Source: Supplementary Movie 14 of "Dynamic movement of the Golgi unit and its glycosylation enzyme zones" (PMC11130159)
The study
The authors tag glycosylation enzymes at their own genes by CRISPR knockin in human cell lines and use super-resolution microscopy to ask where the enzymes sit in the Golgi and how they behave. They call small Golgi bodies, outlined by giantin or golgin-84, 'Golgi units'; these can be isolated or in clusters.

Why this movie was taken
It is a photobleaching (FRAP) experiment in a live Caco2 cell. Magenta is GALNT6-Halo, an O-glycosylation enzyme labelled with Janelia Fluor 549 ligand; green is mNeonGreen-golgin84, a unit rim marker (so the on-screen label; the paper's figure legend says giantin). Cells were incubated with cycloheximide during labelling. One merged 2D Airyscan panel, one image per minute, clock 1 to 30 min; the 561 nm bleach came two minutes after imaging began. The green rectangle marks the bleached region. By the matching figure, arrowhead: bleached single unit; horizontal arrow: bleached unit in a cluster; vertical arrow: unbleached unit. Scale bar 2 µm.

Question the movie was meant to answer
After bleaching, does the GALNT6 signal return, how fast, and does this differ between isolated and clustered units?

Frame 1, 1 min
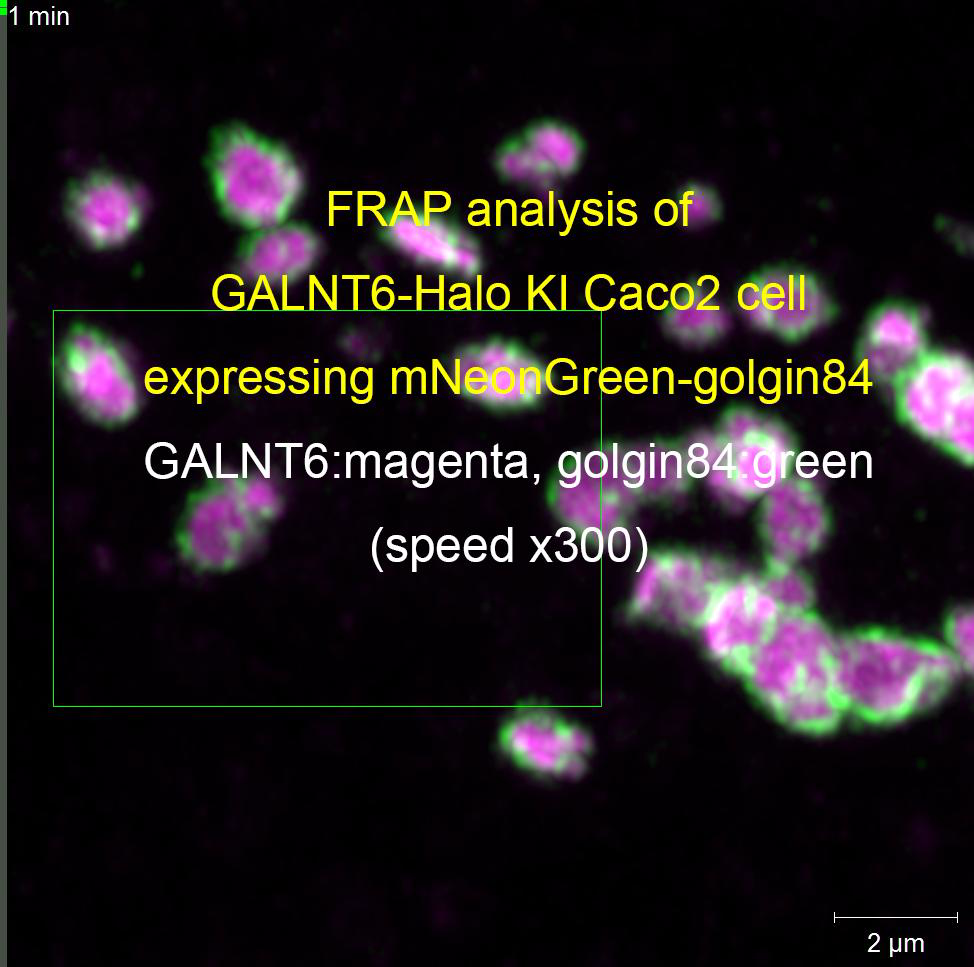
The Golgi of this Caco2 cell is divided into many small units, each about 1-1.5 µm across, some standing apart and others joined into a curved chain. GALNT6, a membrane-anchored enzyme that starts O-glycosylation by adding GalNAc to serines and threonines of cargo proteins, fills the interior of each unit. Golgin-84, a membrane-anchored golgin known to help tether vesicles, outlines the edge, so the enzyme sits within a rim where carriers probably dock and bud.

Resident enzymes stay in the Golgi through retention and recycling in COPI vesicles, but how freely they pass between units is unclear. Bleaching the Halo dye will test this. Because cycloheximide blocks new synthesis, and only enzyme that met the ligand is fluorescent, any returning signal should come mainly from existing GALNT6 arriving from unbleached units, through membrane continuity or by vesicles. A cluster offers close neighbours; an isolated unit would depend on longer-range transport.

The system is now in its pre-bleach state: every clear unit carries GALNT6, including the separate ones inside the marked region and the one at the chain's end, which straddles its border. Enzyme level varies between units, so each must be judged against its own starting value. Touching rims in the chain do not prove that the membranes are continuous.

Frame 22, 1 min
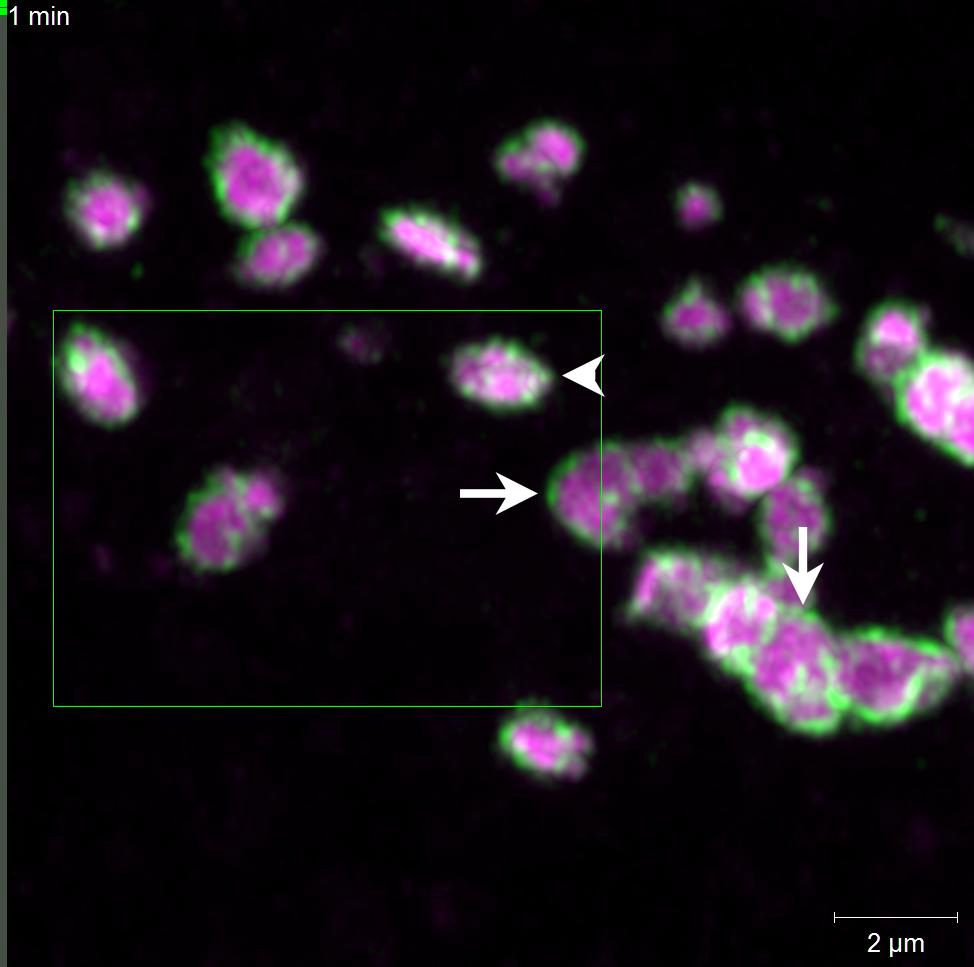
The Golgi is unchanged: this is still the pre-bleach state at clock 1 min, now with the three units to compare marked.

The isolated unit (arrowhead) lies wholly inside the bleach region, with about 1 µm of cytoplasm and no visible GALNT6 or golgin-84 bridge between it and the chain. To regain signal it would need labelled enzyme delivered by carriers, or by tubules too thin or brief to see here. The chain-end unit (horizontal arrow) abuts a neighbour that also holds GALNT6, and a sizeable part of it lies outside the region.

That adds a caution: if its outer part escapes bleaching, GALNT6 could spread sideways within the unit's own membranes and refill the bleached part, without any exchange between units. Such internal mixing would probably be fast, within a frame or two, while supply from neighbours could continue for longer. The unbleached chain unit (vertical arrow) can report imaging fade and any loss of labelled enzyme.

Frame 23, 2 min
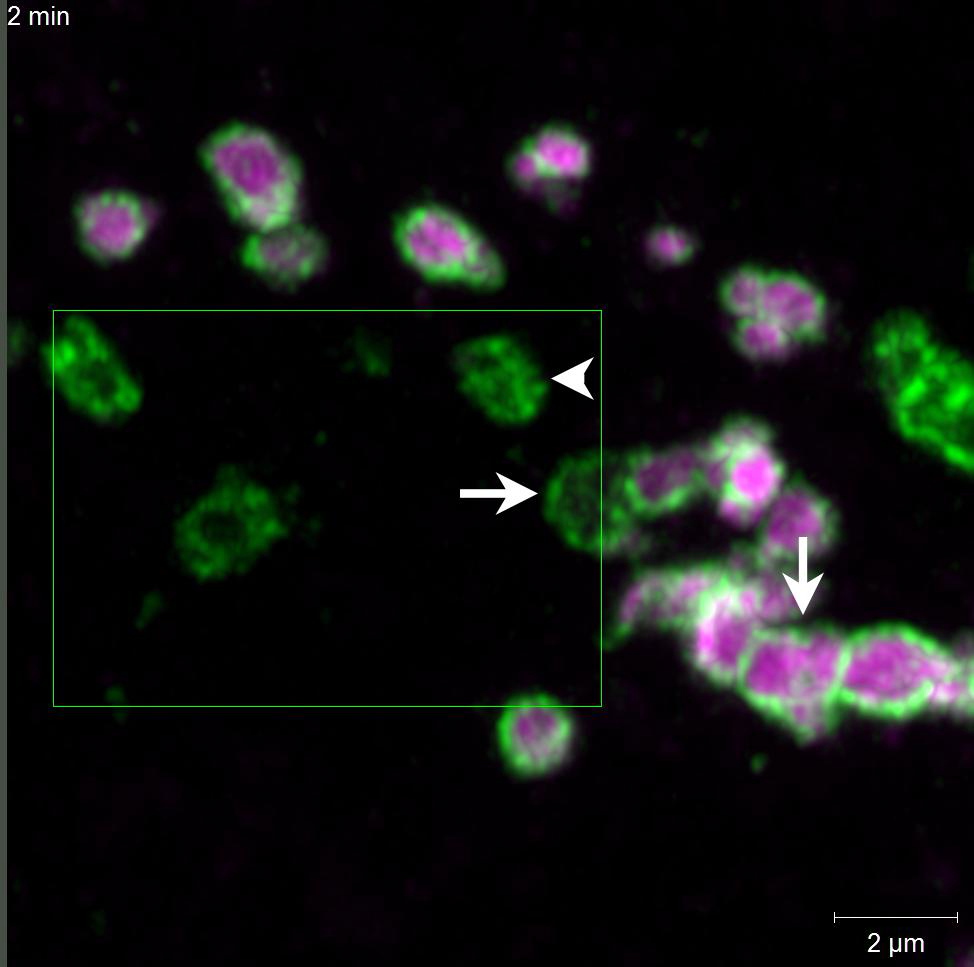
The bleach has now destroyed the JF549 dye on GALNT6 while leaving the units themselves standing. The isolated unit, the chain-end unit and the others in the region have lost almost all enzyme signal (the isolated one keeps about 3%), yet each keeps its golgin-84 outline. The enzyme is probably still there but dark, so recovery starts near zero.

The chain-end unit went dark beyond the region's border too, leaving at most about a tenth. Either the bleach reached further than drawn, or GALNT6 mixed within the unit during bleaching. This weakens my earlier concern about refilling from an unbleached half. Its immediate neighbour still carries GALNT6, so the two have not equalised, which argues against fast, free exchange between touching units.

Stray bleaching seems to reach units just outside as well: the neighbour dims by about a quarter, and a small unit just above the region, as enzyme-rich as its surroundings a minute ago, loses roughly half its GALNT6. That unit is now poor because of the bleach, not by nature. A large cluster at the far edge also lost GALNT6 but kept golgin-84, probably through a second, unmarked bleach. The unbleached arrowed unit stays labelled. Small units also shifted, so contacts can change.

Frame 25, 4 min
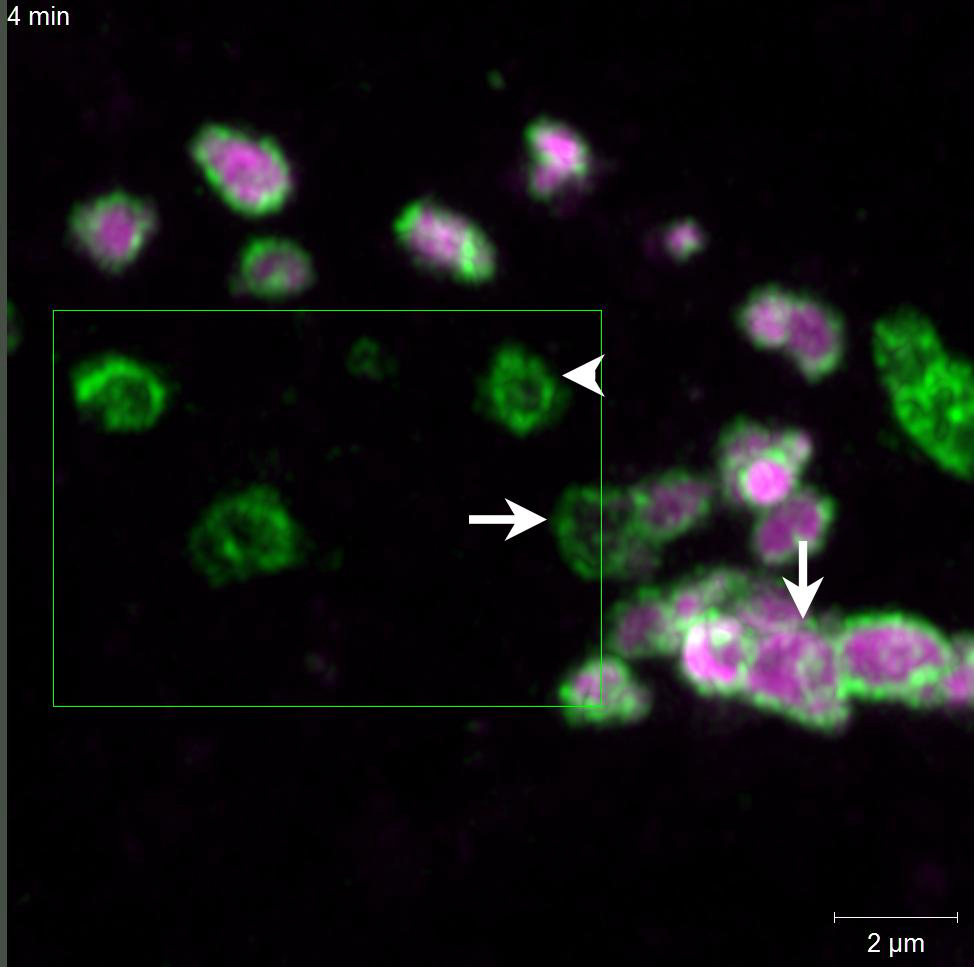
Two minutes after the bleach, the marked units remain nearly empty of labelled GALNT6: the isolated unit shows a golgin-84 rim around an interior at about 7% of its starting enzyme signal, up from about 3%. The three other bleached bodies also gain slightly, but the change is too small to interpret on its own. The chain-end unit stays dim, although its labelled neighbour remains beside it and its glow adds to what is seen there. This argues against a large pool of labelled enzyme refilling the unit from within, and against wide, open continuity with the neighbour, since membrane diffusion over about 1 µm should take seconds to tens of seconds. Slow exchange by vesicles or brief tubules remains possible.

The units themselves are mobile. A labelled unit from just below the region travels roughly 1 µm to its corner, close to the chain, probably along microtubules. It brings its GALNT6 with it, so signal entering the region this way is not recovery. Above the region, the partly bleached, GALNT6-poor unit separates from a richer unit it was touching, still unequal. Contact can therefore be temporary and need not equalise contents.

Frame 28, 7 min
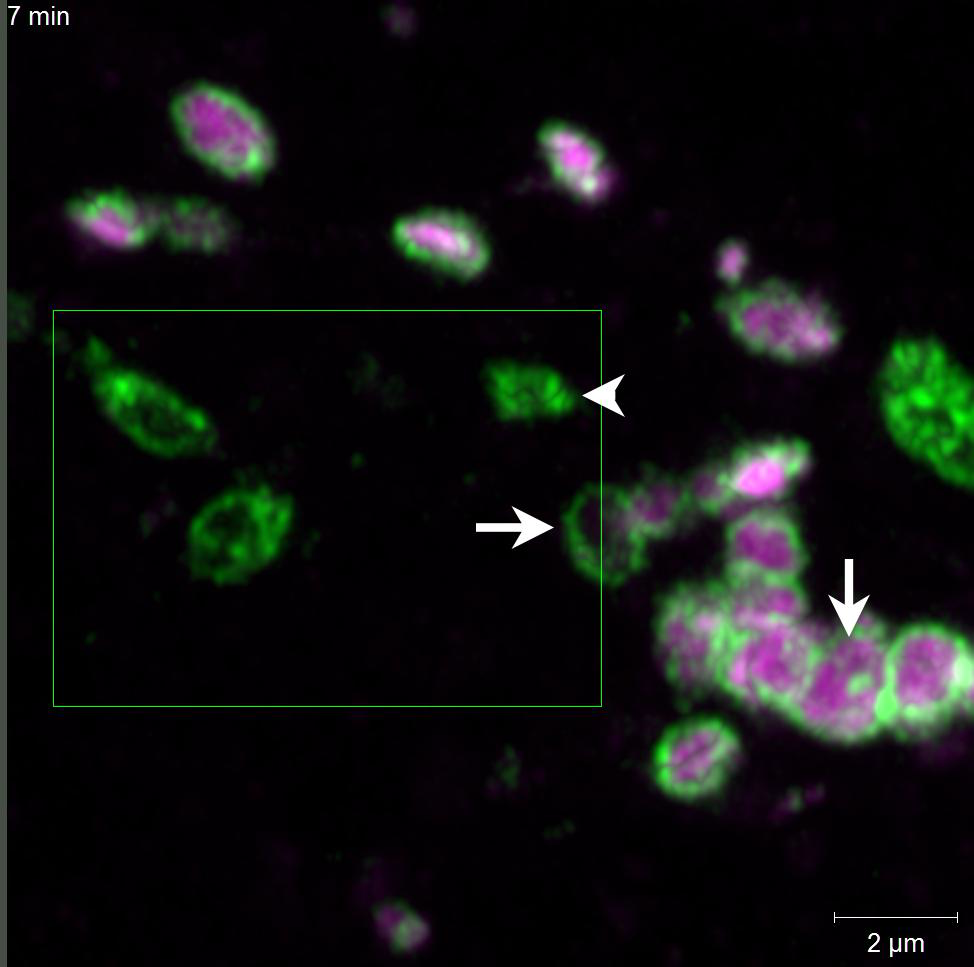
Five minutes after the bleach, labelled GALNT6 is beginning to seep back into the isolated unit, which now holds about a tenth of its starting signal. The other bleached bodies creep upward with it while golgin-84 stays level and unbleached units do not brighten, so this looks like slow arrival of enzyme, although still very little. With no labelled unit touching the isolated one, it probably comes by small carriers or brief tubules. The unit's golgin-84 profile changes from a ring to a compact, filled oval, probably because a flattened unit is tilting. The chain-end unit keeps touching its labelled neighbour and holds a faint GALNT6 haze, partly the neighbour's glow, so contact gives it no obvious lead.

Contacts between units keep turning over. Near the upper left, the partly bleached, GALNT6-poor unit touches a large, enzyme-rich unit, then leaves it and pairs with another within about two minutes, staying poor throughout. Brief docking evidently need not equalise enzyme content. Within the chain, a labelled unit moves into contact with the lower row, closing a gap. The labelled unit that had reached the region's corner travels about 2 µm away again, without visibly delivering enzyme to either marked unit.

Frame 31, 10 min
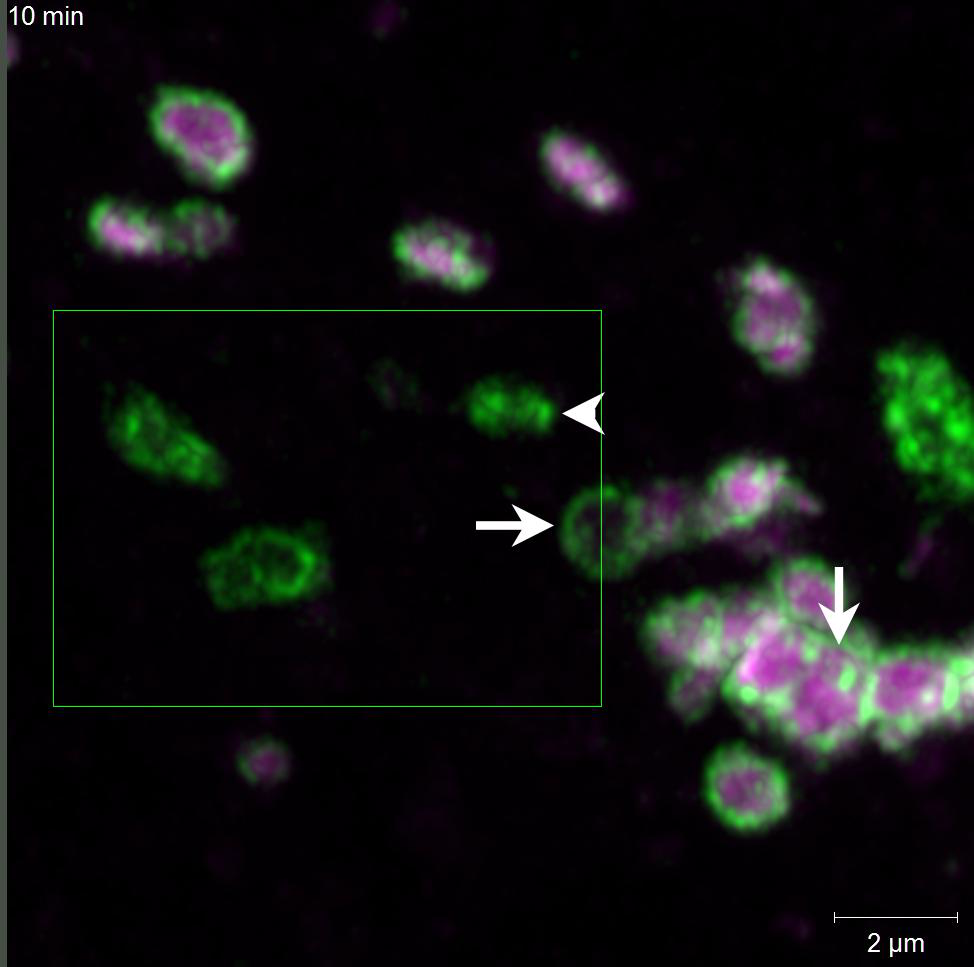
Eight minutes after the bleach, GALNT6 return is slow: the isolated unit, a compact golgin-84 body, still holds only about a tenth of its starting signal. The chain-end unit shows a dim interior haze at under a fifth, although its labelled neighbour stays in contact, so touching a source does not bring rapid filling. In the upper left, the partly bleached unit has now stayed beside its richer partner for at least three minutes and remains poor, so even sustained contact need not equalise content.

The cluster itself is rearranging. The unit linking its two rows slides toward the lower row, leaving the chain-end unit in a short three-unit arm. Any supply from the lower row would now have to cross a gap of visible cytoplasm.

Possible carriers appear among the labelled units. At 8 min a unit near the top sends out a thin GALNT6-bearing tail about 1 µm long, gone by 9 min; such a tubule could export enzyme, though no transfer is seen. A small labelled body beside a large unit near the upper right appears to join its edge within a minute, which could be docking or fusion. Another, probably the one from well below the region, approaches its lower border but stays short of it.

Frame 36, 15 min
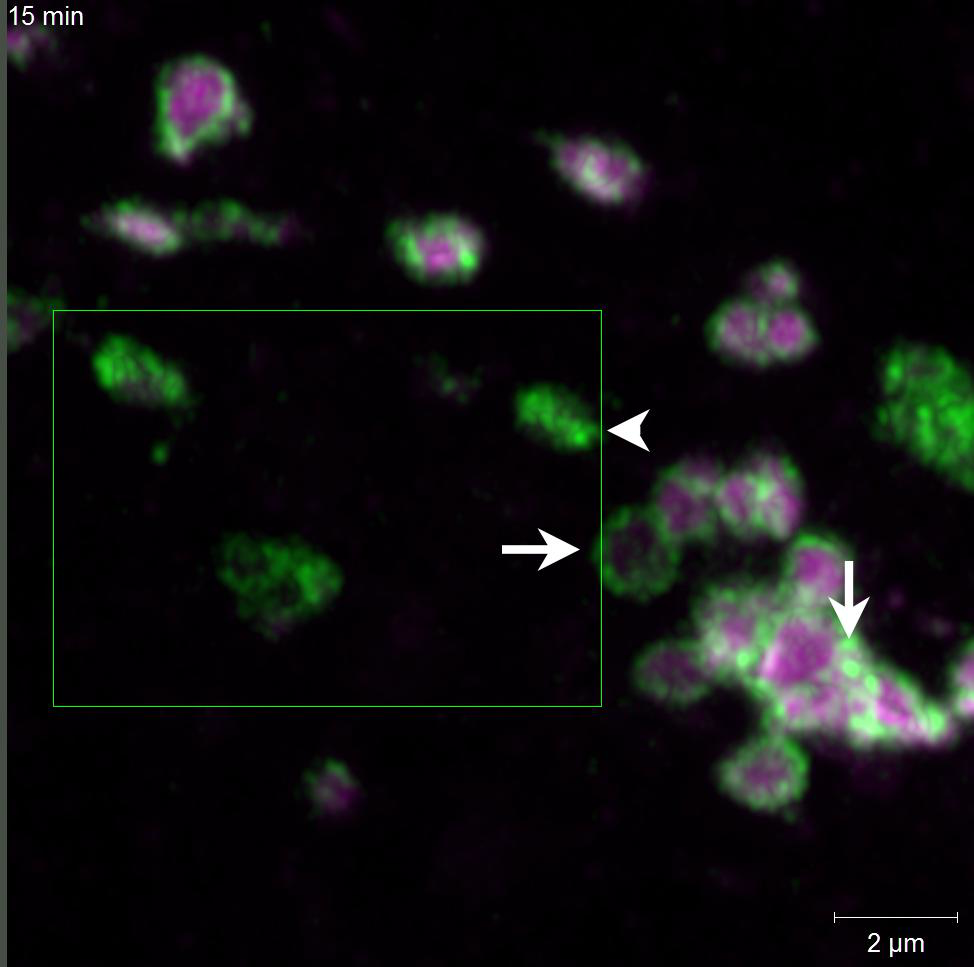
Thirteen minutes after the bleach, the isolated unit is regaining GALNT6: its enzyme signal has climbed steadily since 10 min to nearly a fifth of the starting level, or about a quarter of what unbleached units now show. It also drifts about 0.8 µm toward the cluster, mostly in the last minute, so the rise began before it came closer, and no labelled unit touches it. The left-hand bleached unit and the bleached edge cluster brighten at a similar pace. Enzyme therefore seems to reach separate units without contact, probably in carriers too small or brief to see here. At 14 min a labelled unit near the top again extends a thin GALNT6-bearing tail about 1 µm long, a possible source.

The chain-end unit, still touching its labelled neighbour, shows GALNT6 haze across its interior, also at about a fifth of its start, so its contact gives no clear advantage. The unit between the two rows swings between them, nearly bridging the gap at 12 and 15 min. A labelled unit below the cluster changes from ring to bar and back, supporting a flattened unit that tilts, then touches the cluster.

Near the upper right, a small body is again distinct beside the larger unit, so the earlier joining was probably docking. The upper-left pair remains unequal.

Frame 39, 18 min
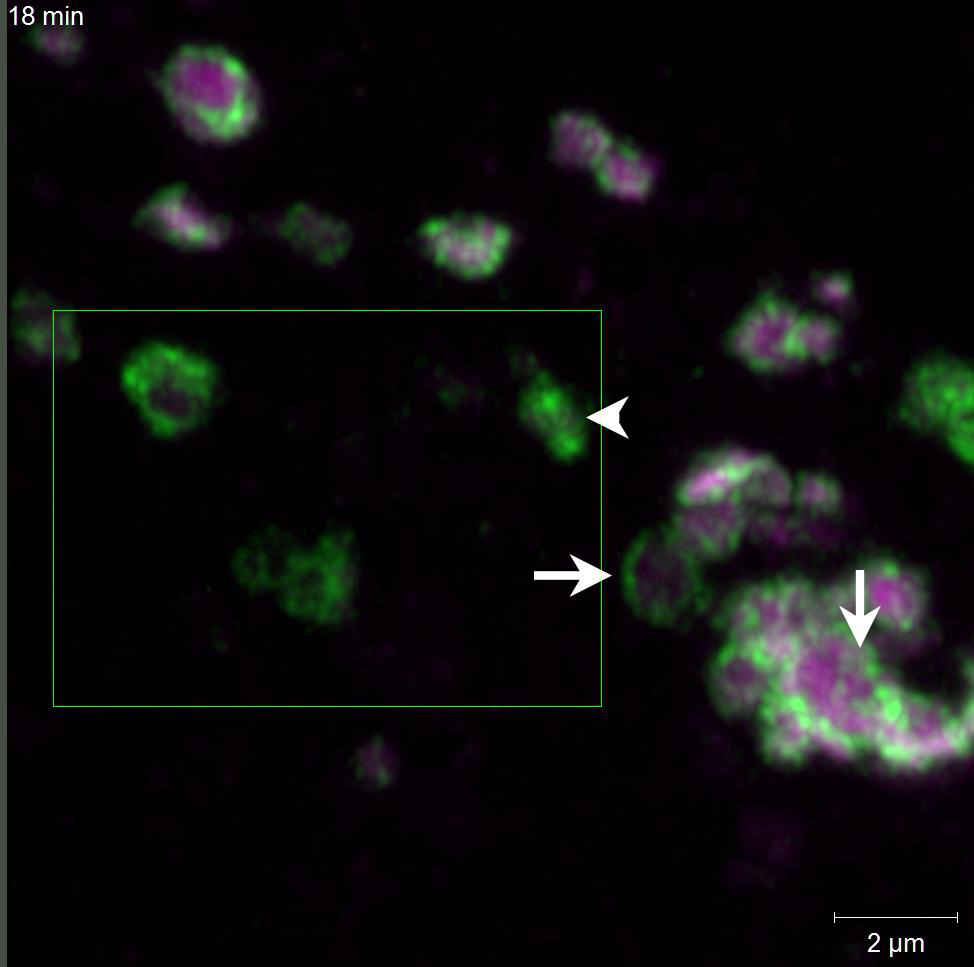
Sixteen minutes after the bleach, GALNT6 is back in both marked units at about a fifth of their starting signal, while unbleached units have begun to dim. The isolated unit now holds roughly a third of what unbleached units show, though nothing labelled visibly touches it. The chain-end unit keeps its neighbour and at 17 min also swings against the labelled lower row, yet is no more than slightly brighter at 18 min, when a gap has reopened. A second contact with a rich source thus produces no jump; return looks gradual wherever the unit sits. The bleached unit at the far left, as it turns from filled oval to ring, shows the same GALNT6 haze inside. It was almost black at 2 min, so the haze is recovery and not residual signal. The larger bleached unit in the middle of the region gains only about half as much.

The upper-left pair separates after many minutes together, the partly bleached unit still poor, which suggests tethering without free mixing. Near the top, one labelled unit resolves into two touching units, both carrying GALNT6. This could be division, but two overlapping units turning into view would look the same. The labelled unit below the cluster turns edge-on and is no longer separately visible; it may have rejoined the cluster or left focus.

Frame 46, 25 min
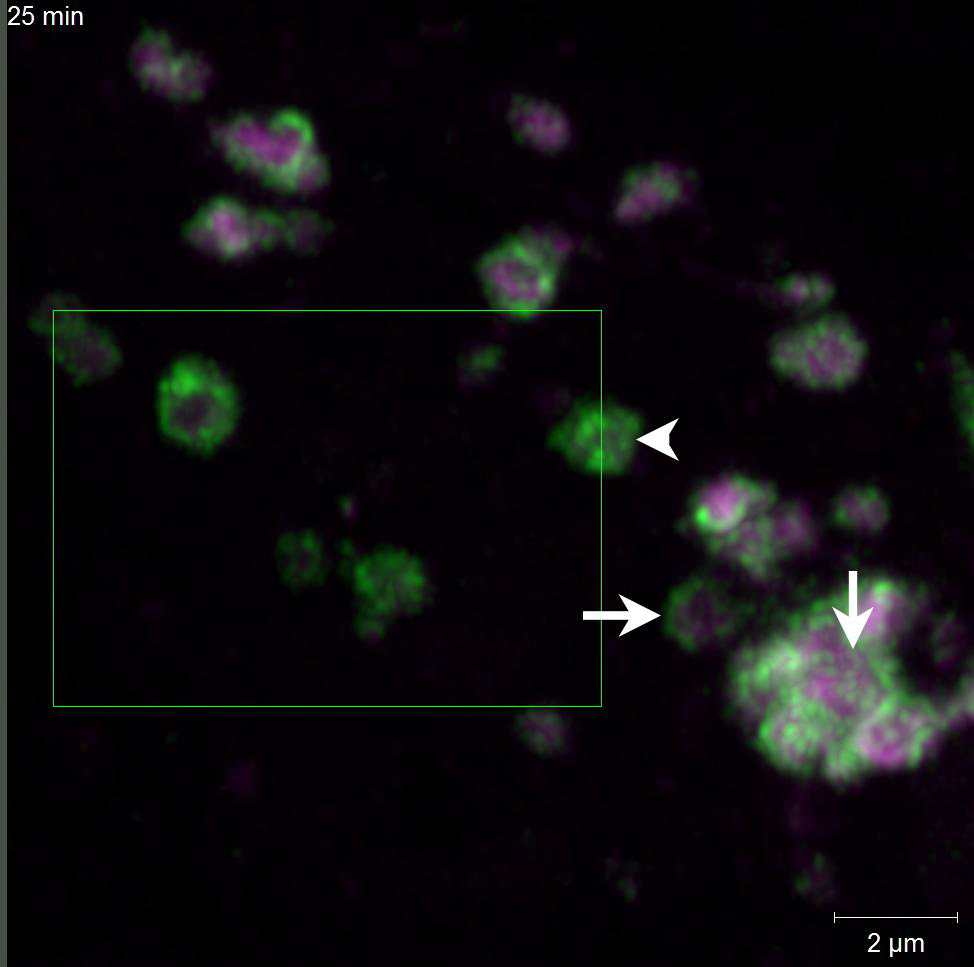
Twenty-three minutes after the bleach, GALNT6 keeps returning slowly to both marked units, each now at about a quarter of its starting signal. The isolated unit holds roughly two fifths of what unbleached units show as it turns from an oval to a ring and then a rounder profile and drifts across the region's border toward the cluster. It is refilling without any visible labelled partner. The chain-end unit stays against its labelled neighbour until about 24 min, its outline almost merging with it at 23 min, then parts from it by 25 min. With a gap around it, its haze is still there, so it is not just the neighbour's glow. Its neighbour has meanwhile faded, and the chain-end unit has gone from under a fifth to about half of the neighbour's level. That convergence combines gain on one side with loss or imaging fade on the other: unbleached units have lost about a third of their signal since 4 min. Fade also hides some of the true recovery.

The upper-left pair touches again and remains unequal. The two units near the top part, rejoin and part again, each keeping GALNT6; whether they arose by division remains unresolved. The lower row gathers into a rounder mass, so cluster shape changes faster than enzyme content.

